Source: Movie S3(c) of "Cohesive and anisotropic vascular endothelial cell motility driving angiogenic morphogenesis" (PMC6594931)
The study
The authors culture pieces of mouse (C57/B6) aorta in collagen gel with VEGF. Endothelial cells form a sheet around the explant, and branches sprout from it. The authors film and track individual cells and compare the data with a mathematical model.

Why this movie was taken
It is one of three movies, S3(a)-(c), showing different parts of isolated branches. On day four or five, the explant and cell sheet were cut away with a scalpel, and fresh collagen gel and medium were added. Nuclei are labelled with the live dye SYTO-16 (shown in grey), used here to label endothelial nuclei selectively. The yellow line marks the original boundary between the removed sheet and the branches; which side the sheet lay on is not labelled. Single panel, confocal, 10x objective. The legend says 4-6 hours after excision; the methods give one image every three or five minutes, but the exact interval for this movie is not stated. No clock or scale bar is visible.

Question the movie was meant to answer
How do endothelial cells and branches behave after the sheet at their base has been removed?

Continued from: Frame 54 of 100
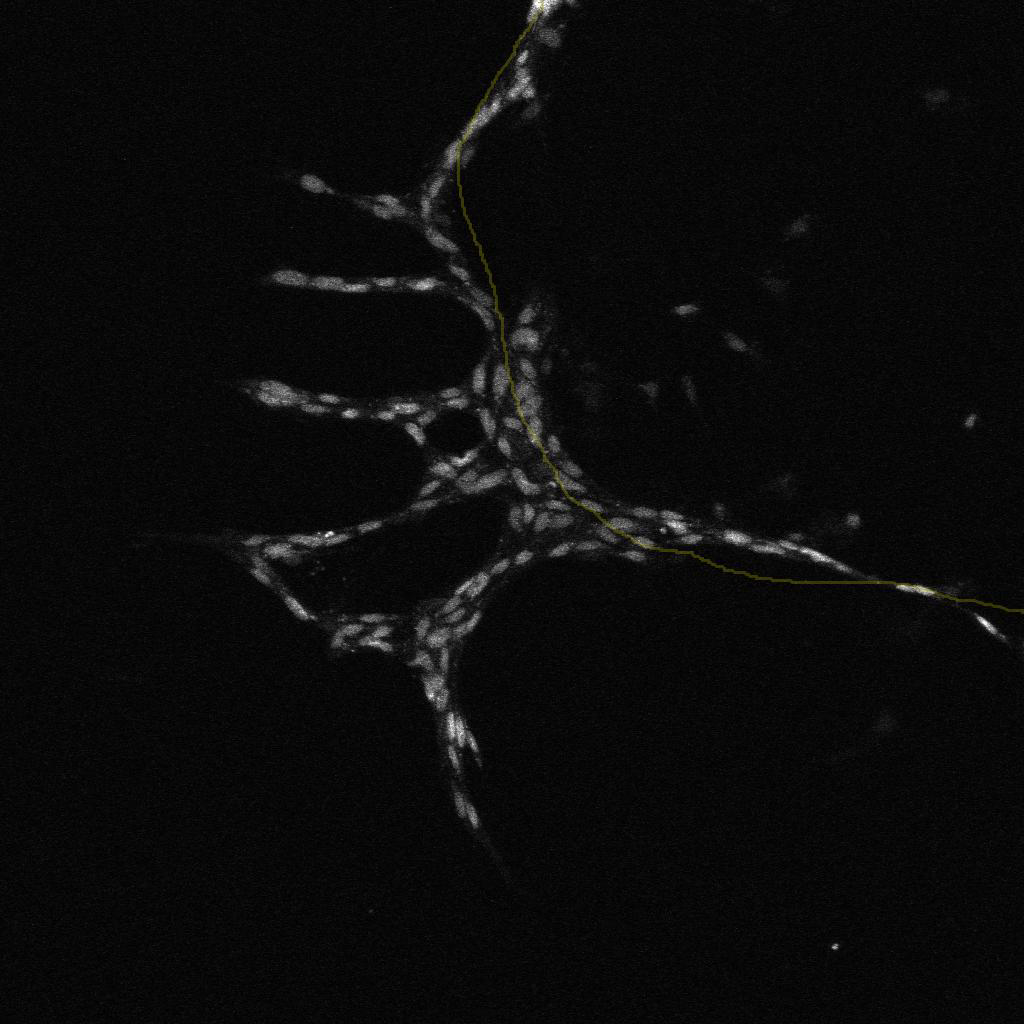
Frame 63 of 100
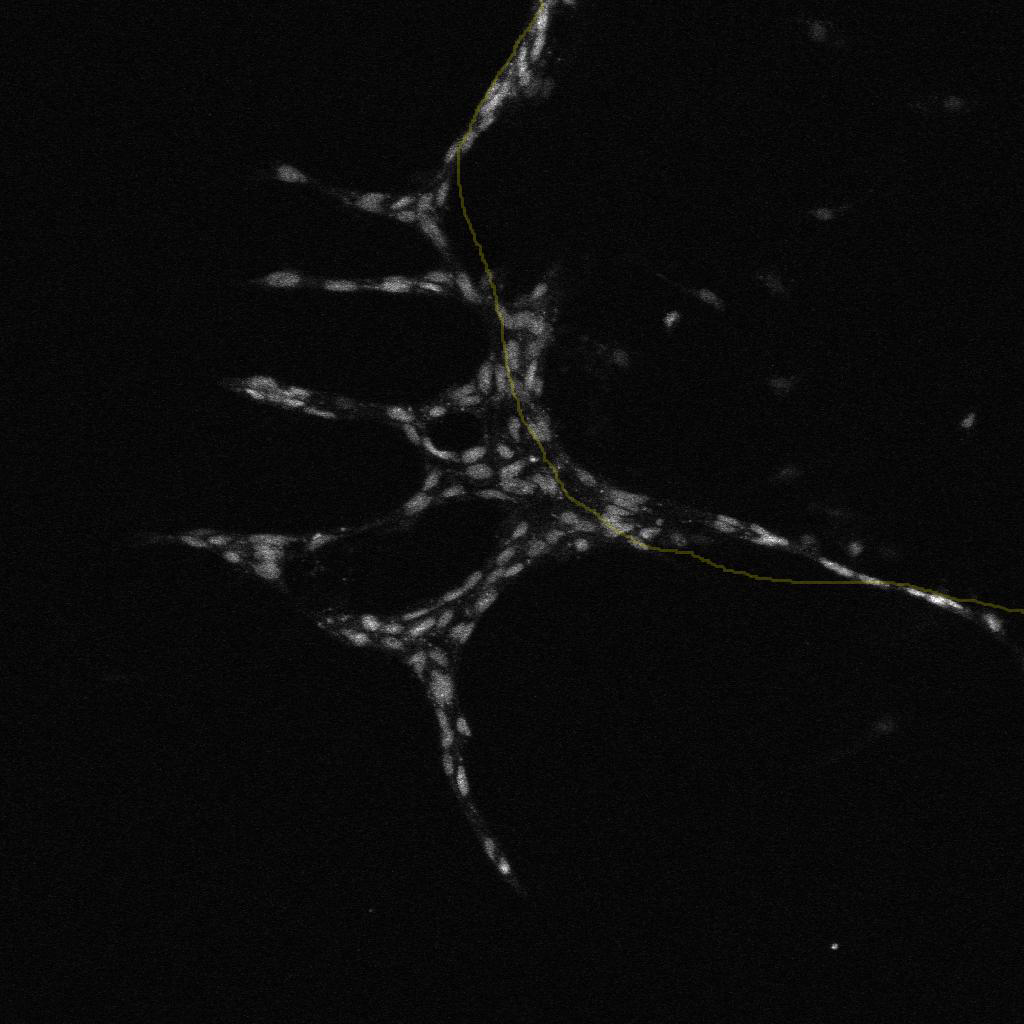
Leading cells are now moving their bodies into protrusions they had already laid down, which supports my guess that protrusion comes first. At the lower loop's outer corner, several nuclei file into the long process that was empty before. The downward leader also moves down its process, with a gap opening behind it.

The loop pays for this. One bridge nucleus joins the lower partner, while the other draws back to the outer corner, leaving a thin, nucleus-free strand. The strand is probably stretched cytoplasm, so the anastomosis persists but may be weak.

The shared lower base regains a double file as crowding at the downward junction eases. Cells may come from both the junction and the hub. In the thick arm, outward movement closes the gap into a continuous file.

Hub cells also push back over the original boundary: the upper hub bulges into the presumed cleared side about as far as at the start. There a hub cell turns across the remaining gap and nearly meets the second branch's root, but the stretch toward the fork thins. The first branch's leader advances farther without detaching.

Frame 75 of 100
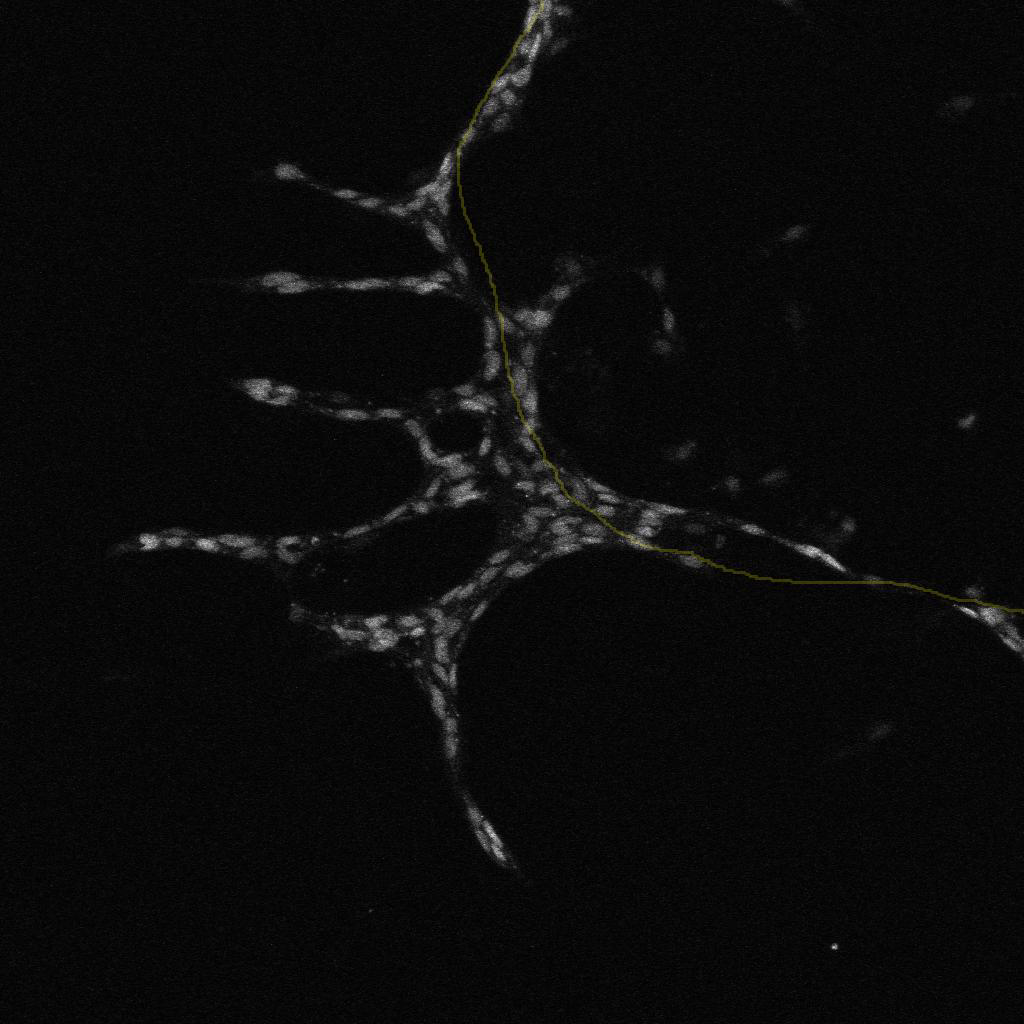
The lower loop thins to little more than a thread as leader and bridging cells pursue separate paths. Several nuclei advance in a file beyond the loop's outer corner, while one crosses the bridge to the lower partner's end. A faint strand still spans the gap behind it, probably stretched cytoplasm, so the anastomosis holds but without a nucleus in the span. Followers refill the upper partner's cord.

The downward leader draws back slightly as followers catch up, bunching nuclei at the tip and opening a gap behind them. In the thick arm, outer cells keep moving outward faster than those behind, reopening the gap that had closed.

Hub cells again extend a sprout into the presumed cleared side. Nearby gel cells form an arc facing its tip; they may be making contact, but nuclei cannot establish this. The upper hub thins into two files as its cells redistribute. Its near-link to the second branch remains unfilled, although nuclei reoccupy the stretch between that branch and the fork.

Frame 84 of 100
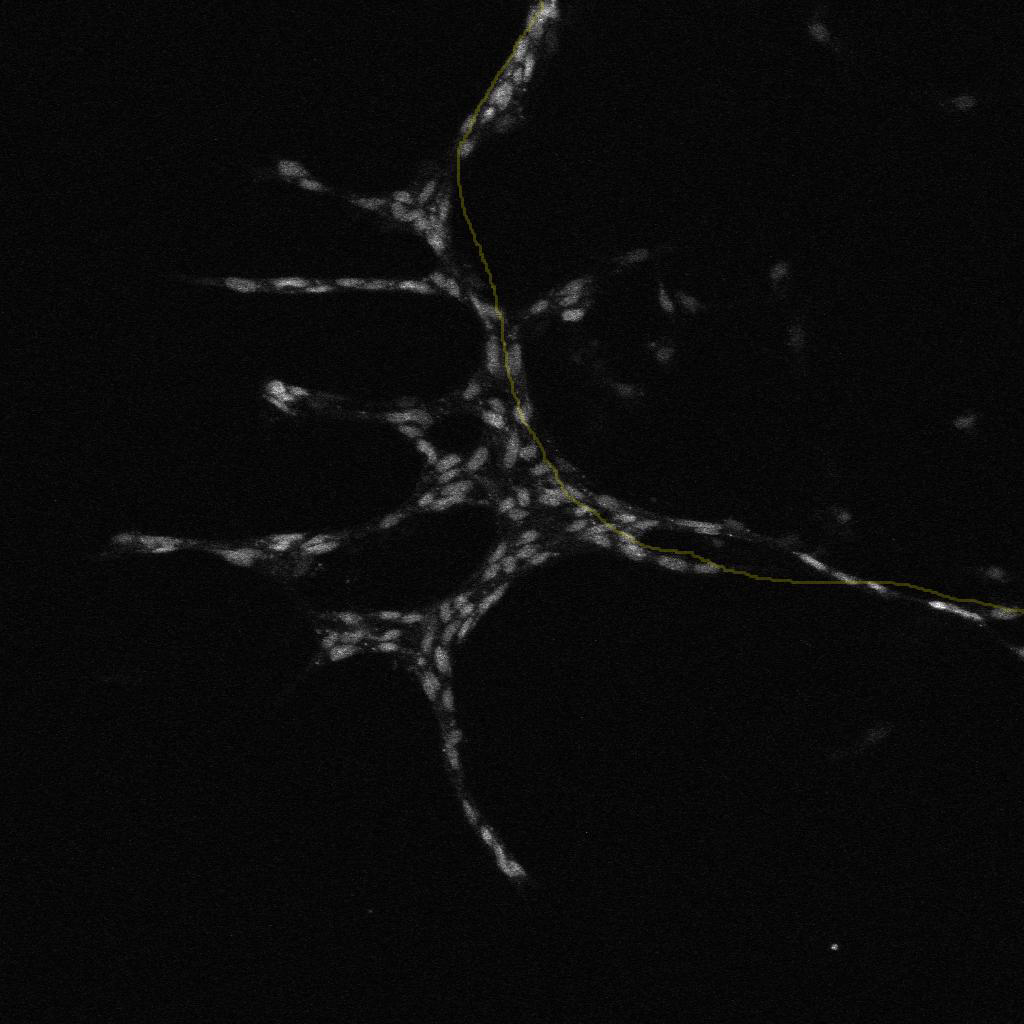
The hub and second upper branch are joined again: a slim nucleus lies across the stretch that stayed empty, so that link can be rebuilt without the sheet. The second branch also lengthens, its clustered leaders spreading into a single advancing file. Continuity weakens elsewhere: cells crowd back into the first branch's fork while a gap in the nuclei opens toward the upper cord. In the small-loop branch, the tip cells draw back into a compact cluster while followers return to the base, leaving a sparse stretch.

The lower loop is held only by its thin, nucleus-free strand. One partner keeps advancing outward; the other sends a fine process away from the bridge, so it probably begins a sprout of its own while still tethered. Followers fill the downward branch's gap as its leader advances. Thick-arm cells appear to close their gap from both sides.

The sprout into the presumed cleared side lengthens behind one leading cell, but its base thins, as in the earlier failed sprouts. The gel-cell arc breaks up, so lasting contact looks less likely.

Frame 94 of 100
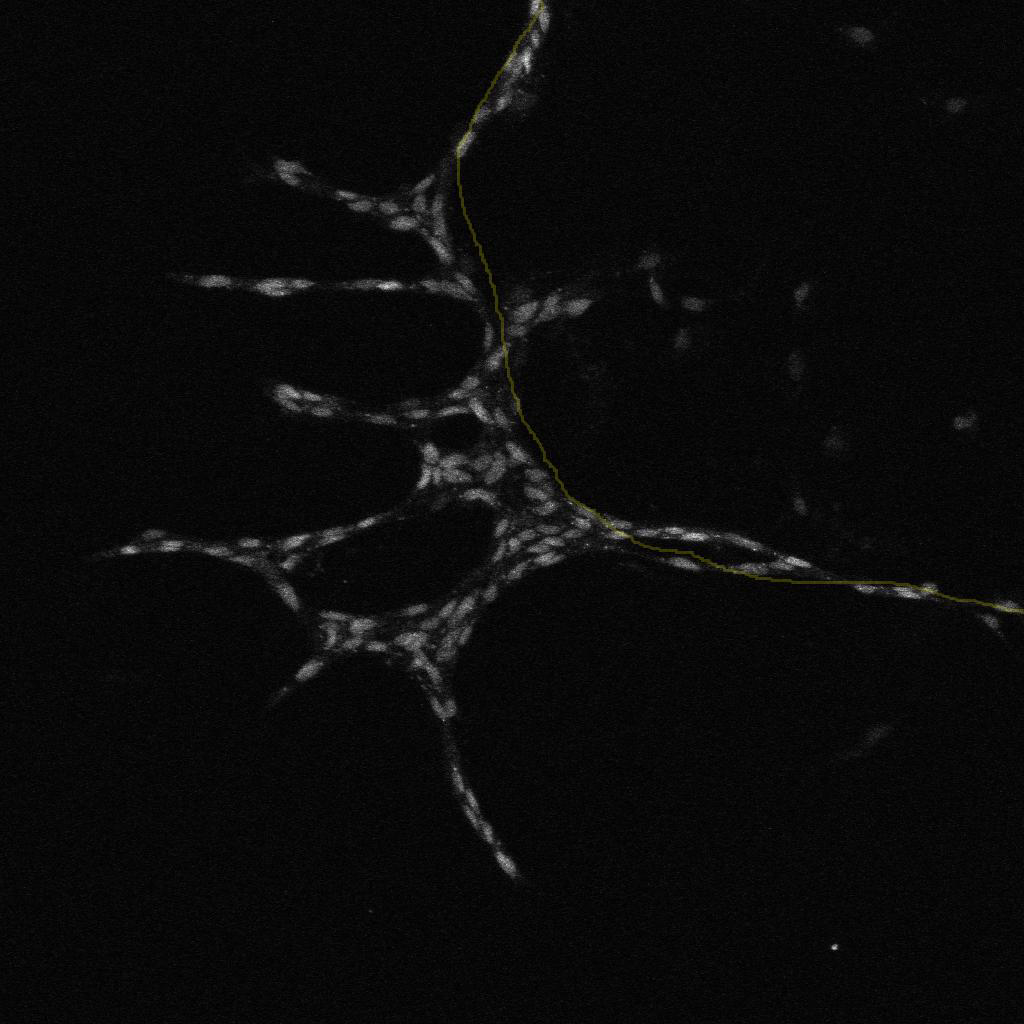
The cells of the lower loop strengthen its thread again: nuclei gathered at the outer corner of the upper partner turn down the old bridge, and one now spans most of the way to the lower partner. The surviving strand probably guided them, so a link can be reduced to a thread and then repopulated. The lower partner still sends one cell out along its fine process, again moving its body after protrusion.

The small loop, by contrast, loses nuclei from its outer side as cells there bunch at the root of the upper lower branch; its own branch now connects mainly through the upper limb.

A nucleus leaves the paired file in the upper hub and enters the base of the cleared-side sprout, thickening it, but leaves the hub nearly single-file. The sprout's leader moves farther out, then draws back beside the gel cells; a very fine strand appears to tie it to the file, with contact to the gel cells unproven. Followers also fill the first upper branch's gap, and the second branch lengthens.

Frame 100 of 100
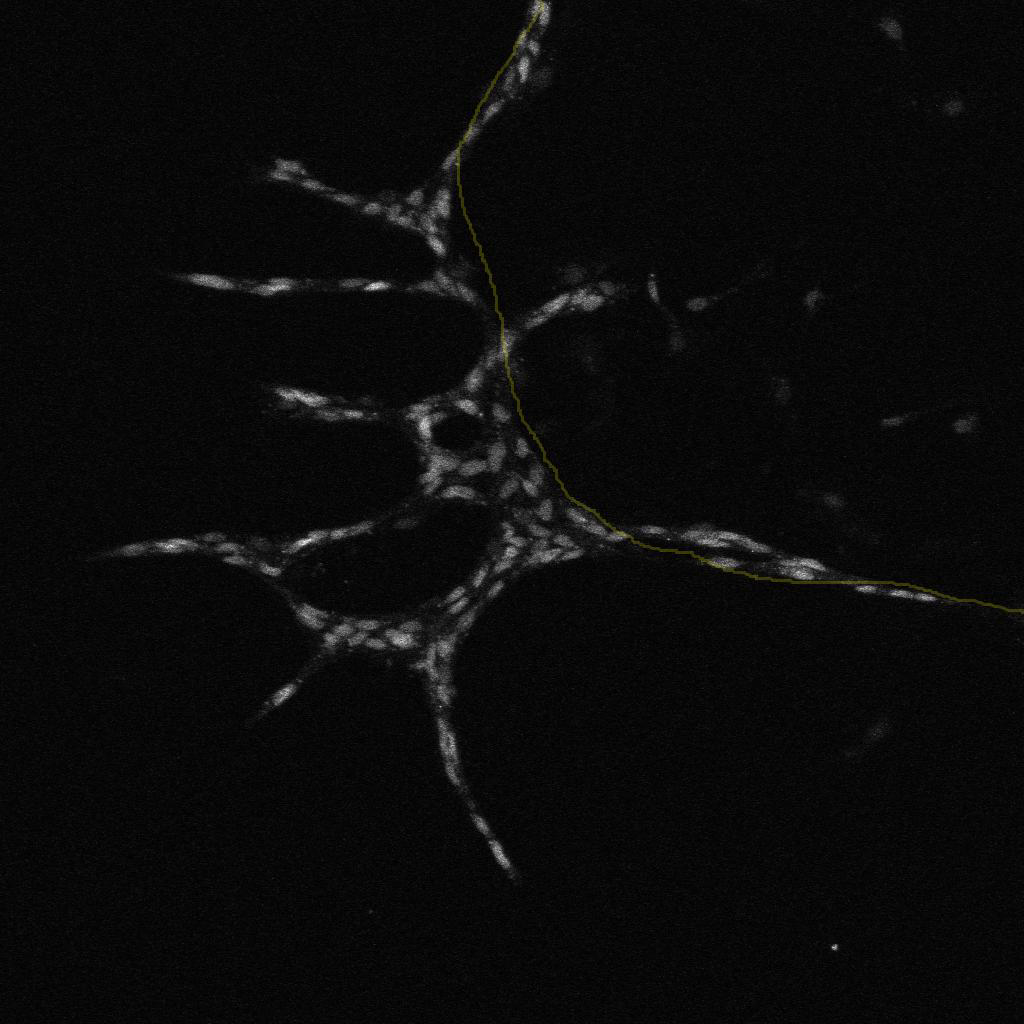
The isolated network is still reshaping itself as the movie ends, and its own cells close the small loop again: a nucleus moves onto the sparse outer side and stays there, so that loss was reversible. The branch beyond pays for this with a nucleus-poor stretch just outside the loop. On the lower bridge, the crossing nucleus reaches the lower partner, leaving a thin strand that probably still links them, and the lower partner's leader pulls farther out from its cord. In the downward branch, followers fill the gap while the tip stays almost still.

On the presumed cleared side, sprout cells stretch outward in a slim file as its base thins. Their leader comes up against a slender gel cell, then turns back and rejoins the tip of the file, leaving a small gap to that cell; any contact was brief, and the file closed up rather than following its leader out. The hub's link to the second upper branch empties once more.

Over this movie, cells moved both ways, rebuilt broken links and at least twice probably divided without the sheet. Continued supply or push from it was therefore not required for motility, though persistent growth into the cleared side was not established.

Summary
Endothelial cells in this isolated network migrate along shared cords, so each branch's length and continuity depend on how fast its leaders, followers and hub cells exchange places. The 100 frames span roughly 5-8 hours if images were taken every three or five minutes. The probable divisions pass from one condensed body to separated daughters in a single frame, so the spacing could be longer.

In frames 1-12, cells leave the hub, cords thin, and the upper link breaks from both hub and upper cord. Several nuclei condense or fragment, probably dying. In frames 12-28, cells grow back across both breaks, restock the lower branches and form a bridge that closes a large loop. One nucleus in the thick arm (frames 17-20) and one in the upper cord (frames 29-33) probably divide. In frames 28-54, cells cross the bridge in both directions and at times converge on the hub. In frames 54-100, the bridge is reduced to a nucleus-free strand and then reoccupied. Both upper branches, both partners of the lower loop and the downward branch end farther out than they began. The small-loop branch makes little net gain. Hub cells repeatedly sprout into the presumed cleared side, but earlier sprouts collapse.

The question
The movie answers this partly. Without the sheet, cells keep migrating in both directions, several branches lengthen, others retract, and cords break and reconnect (frames 7-28, 41-54, 75-100). The network's own cells can therefore sustain movement and remodelling for the length of the movie. Cells also move towards and beyond the original boundary, but sprouts there fail (frames 18-28), and the last one is thin-based, its leader turning back to the file (frames 75-100). Lasting growth into the cleared region is not shown.

The movie cannot show whether removal changed speed or direction, because it has no uncut control or pre-cut frames. The sheet side is inferred, and nuclei do not reveal junctions or forces.

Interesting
1. Most apparent deaths occur early (frames 4-28), with few afterwards. Cutting, light or dye toxicity, or strain in thinning cords could cause them; the nuclear signal falls by more than half during filming, so light exposure was not trivial. I am fairly confident of the clustering, but not of the cause. Caspase reporters in cut and uncut cultures, at different light and dye doses, would help separate these.

2. Cells often re-enter nucleus-free stretches or existing processes (frames 12-15, 22-28, 54-63, 84-94). The lower bridge keeps a faint strand while it has no nucleus, and the broken upper link regrows a process before nuclei cross it, so cytoplasm is one likely guide; basement membrane or collagen tunnels may add to it. Reuse of these paths is clear; what steers the cells is a guess. Membrane and VE-cadherin reporters, collagen IV staining and collagen reflection imaging could identify it.

3. The hub advances and withdraws across the old boundary. Its upper part bulges past the line at frame 1, draws back by about frame 33, bulges about as far again by frame 63, and lies mostly at or behind the line by frame 100 apart from its sprout. Weak anchorage in fresh gel, tension from the outward branches or few followers could make each advance short-lived. I am fairly sure of the back-and-forth, given one field, but not that the final withdrawal is lasting. Varying the new gel's stiffness, laser-cutting outward branches, marking the gel interface with beads and filming longer would test this.

